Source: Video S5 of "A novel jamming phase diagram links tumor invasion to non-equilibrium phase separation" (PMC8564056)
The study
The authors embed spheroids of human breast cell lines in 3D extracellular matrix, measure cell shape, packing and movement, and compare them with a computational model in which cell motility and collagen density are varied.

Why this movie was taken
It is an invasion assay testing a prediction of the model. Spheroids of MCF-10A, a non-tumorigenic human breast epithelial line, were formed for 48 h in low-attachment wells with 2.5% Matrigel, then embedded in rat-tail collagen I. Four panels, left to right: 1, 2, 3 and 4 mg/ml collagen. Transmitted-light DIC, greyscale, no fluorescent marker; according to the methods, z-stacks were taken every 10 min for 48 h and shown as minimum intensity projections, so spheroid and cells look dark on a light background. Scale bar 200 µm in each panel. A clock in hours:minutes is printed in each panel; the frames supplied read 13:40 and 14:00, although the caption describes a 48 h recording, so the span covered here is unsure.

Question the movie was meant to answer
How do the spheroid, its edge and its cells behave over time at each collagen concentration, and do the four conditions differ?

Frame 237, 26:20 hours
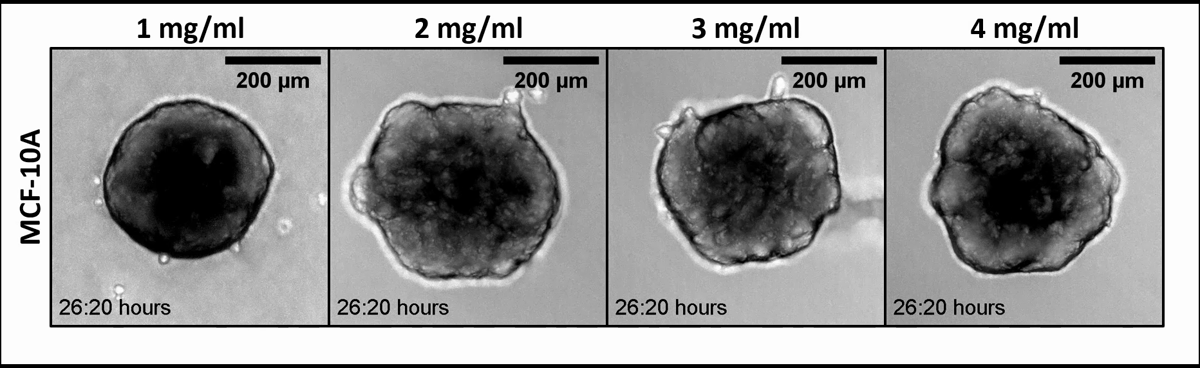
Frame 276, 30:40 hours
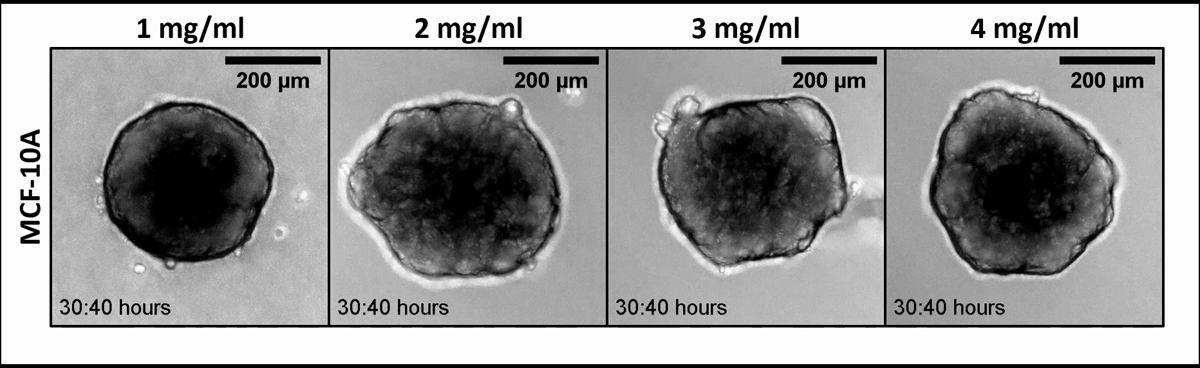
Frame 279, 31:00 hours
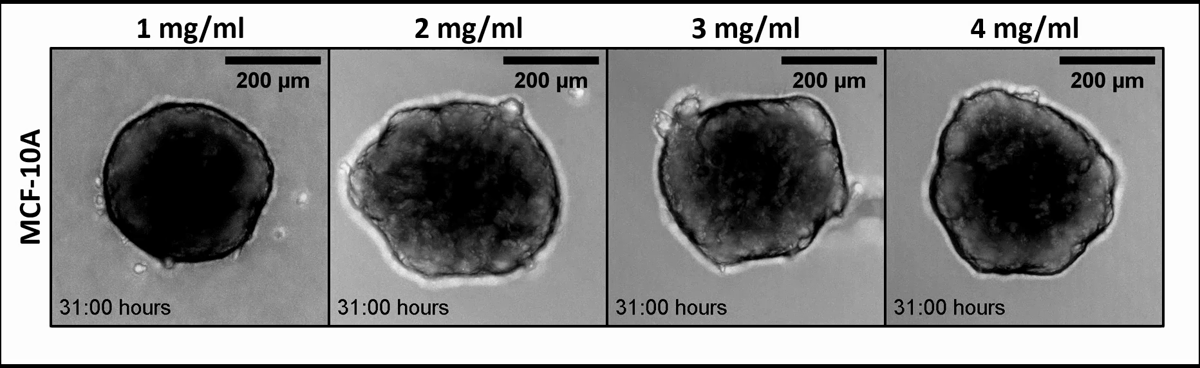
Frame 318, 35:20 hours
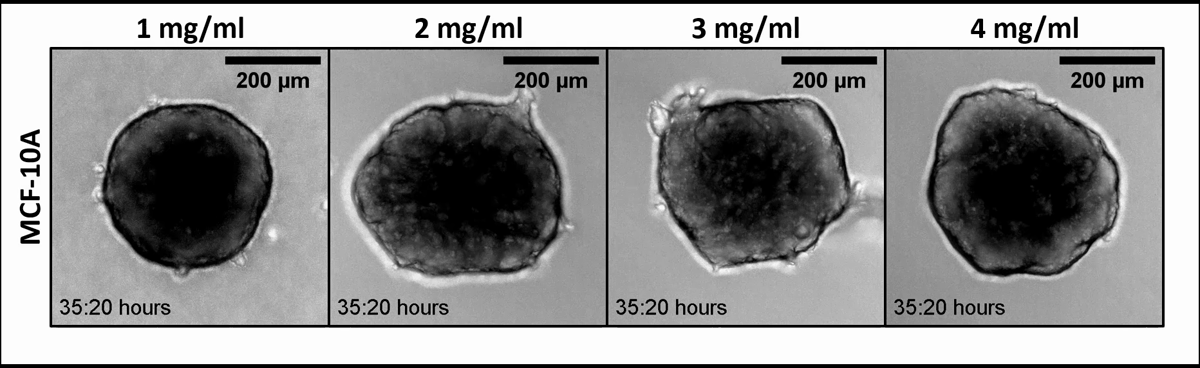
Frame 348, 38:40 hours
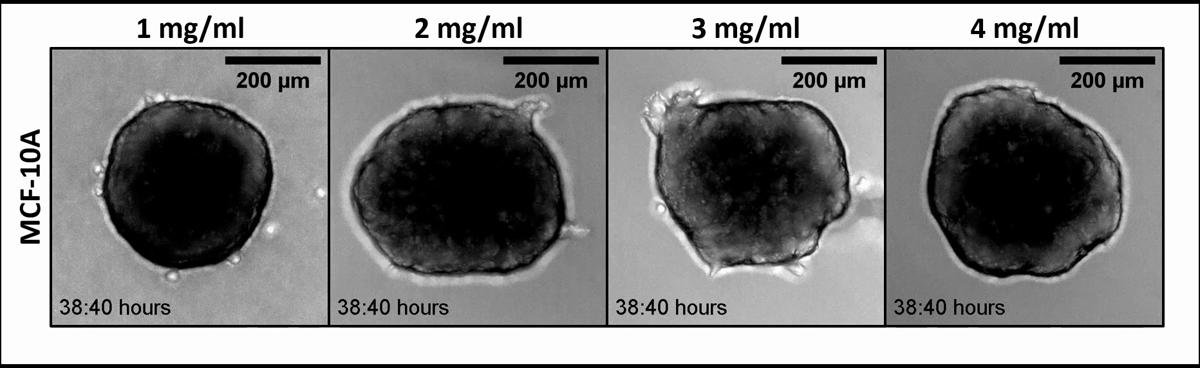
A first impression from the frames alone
A persistent curved internal boundary where lobes merge, possibly a sealed pocket or infolded surface. Seen: from about 25:20 the close-up shows a small dark ring or arc just inside the upper-right rim, near the inner end of a cleft. It changes between a ring (26:20, 31:00, 35:00) and a longer arc (40:00-47:00). It stays in the same region for about 20 h while the outer outline smooths over it. Inference: the outer outline may close before the inner surfaces fuse, trapping collagen, Matrigel, fluid or an old basement-membrane-covered surface inside. If so, a smooth rim does not mean complete merging. Alternatives are a fold on the upper or lower face, or a superposed cell group, because the image is a minimum projection. My notes did not mention this structure.

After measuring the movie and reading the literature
A merging cleft may leave a lasting outline
In one breast-cell cluster in dense collagen, a curved dark outline about 25-40 µm across recurs for about 20 hours just inside the smoothed edge where two bulges met, but the flattened images cannot show whether it is a buried pocket or a fold seen through the cluster.

Does a smooth spheroid edge mean that the lobes beneath have merged? The deciding test, the z-stack or labels, is not available, so this cannot be answered here. What can be answered is whether the first reader's ring is real: it is, at one site in one spheroid (4 mg/ml).

In a band inside the rim this direction has median rank 0.96 for dark-line strength from frame 229 on and is in the top fifth in 96% of distinct images. A circle fit beats 90-100% of matched positions in 19 of 20 chosen frames, failing at frame 208 before the ring exists. The frames were hand-chosen, which favours the ring. Its diameter is 25-42 µm. Other sites are as strong: 205 degrees in this spheroid and 130 degrees at 3 mg/ml.

By eye, a hook continuous with the upper lobe's rim curls into a ring at frames 203-241, gives way to a straight line from the notch at 258-272, returns as a ring at 276-285, fades, is clear at 312-326, and becomes a long arc at 385-420. The place lasts about 20 h; a single object is not proven.

I favour a leftover cleft surface, tucked in or overlapped, at about 60%. In this panel 3 of 4 late lines lie within 5 degrees of an early cleft, but early clefts at 115 and 160-165 degrees left none, and the correlation fails in 3 of 4 panels. So no general rule is claimed. Similar lines at lobe junctions in 2 of 2 MCF-10A panels of Video S1 were seen by eye only.

Superposition is a serious rival. The movie is a minimum projection of a 200 µm stack and the outer contour is doubled here. A sealed pocket is possible but untested: the ring interior is as bright as or brighter than adjacent tissue and far below background, which excludes only a clear gap through the whole thickness.

Figure 5E of the source paper shows a faint, unmarked arc in the same place. The paper reports cell-free voids in these spheroids and attributes them to Matrigel, so matrix within a smooth spheroid is not new. In ovarian cells a basement-membrane-like coat stops spheroids coalescing. What remains new is the time course of one cleft becoming an inner outline. Seven searches found no match, which is limited evidence. It is a real but modest feature with an ordinary likely cause, worth a look in the original stack.

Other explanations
1. SUPERPOSITION of an unrelated lobe or cell group on the top or bottom face, about 28%. For: minimum projection of a 200 µm stack; outer contour doubled at this site; a lobe outline seen within the body at 3 mg/ml; failure of the cleft rule in 3 of 4 panels. Against: continuity with the rim and cleft at its birth. An open fold on a face, part of the favoured reading, would look the same.
2. SEALED POCKET of collagen, Matrigel or fluid, about 15%, a subset of the favoured reading. For: a bright gap seems bridged by a thin line near frames 234-265 (by eye); the authors report Matrigel-associated voids in these spheroids. Against: the ring interior is about as bright as, or brighter than, adjacent tissue and far darker than background, so no clear gap through the whole thickness; a small buried pocket remains possible.
3. LARGE OR DYING CELL, or a cell whorl, about 8%, mainly for the frame 276-326 rings. For: the ring is lost at 258-272. Against: it returns at the same cleft.
4. EPITHELIAL LUMEN, about 3%. No marker; it starts at an outer cleft.
5. COMPRESSION, REPEATED FRAMES or CONTRAST DRIFT, about 1%. It recurs through distinct images and outranks most matched positions.

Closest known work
Nearest, opened: PMC8564056 (source). Same spheroid type, Matrigel-attributed voids under smooth edges in fixed sections. Left as new: only the time course at one site of a cleft becoming an inner outline.
PMC8358442, opened in passages: ovarian spheroids with a basement-membrane-like coat do not coalesce; collagenase IV partly restores this. Same: coat as a possible barrier. Differs: other cells, separate spheroids in suspension, no retained interface under a closed rim in the passages read.
PMC7387529, opened in passages: spheroid fusion departs from the liquid-drop model, matrix remodelling one suggested cause. Differs: no internal boundary in the passages read.
Abstract or opening only: PMC9984376, MCF-10A spheroids in 1 and 4 mg/ml collagen, metabolism; PMC4684506, basement membrane mechanics of MCF10A acini.

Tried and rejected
First ridge kymograph: mask included the bright halo, so the rim contaminated the band; replaced by a dark-tissue mask. An earlier run stopped on a library error. General rule that early clefts leave late lines: fails in 3 of 4 panels, dropped. Dose dependence: one spheroid per condition, not claimed. Simulation movies opened, not informative. Seven literature searches gave no matching time-lapse report; a limited search.

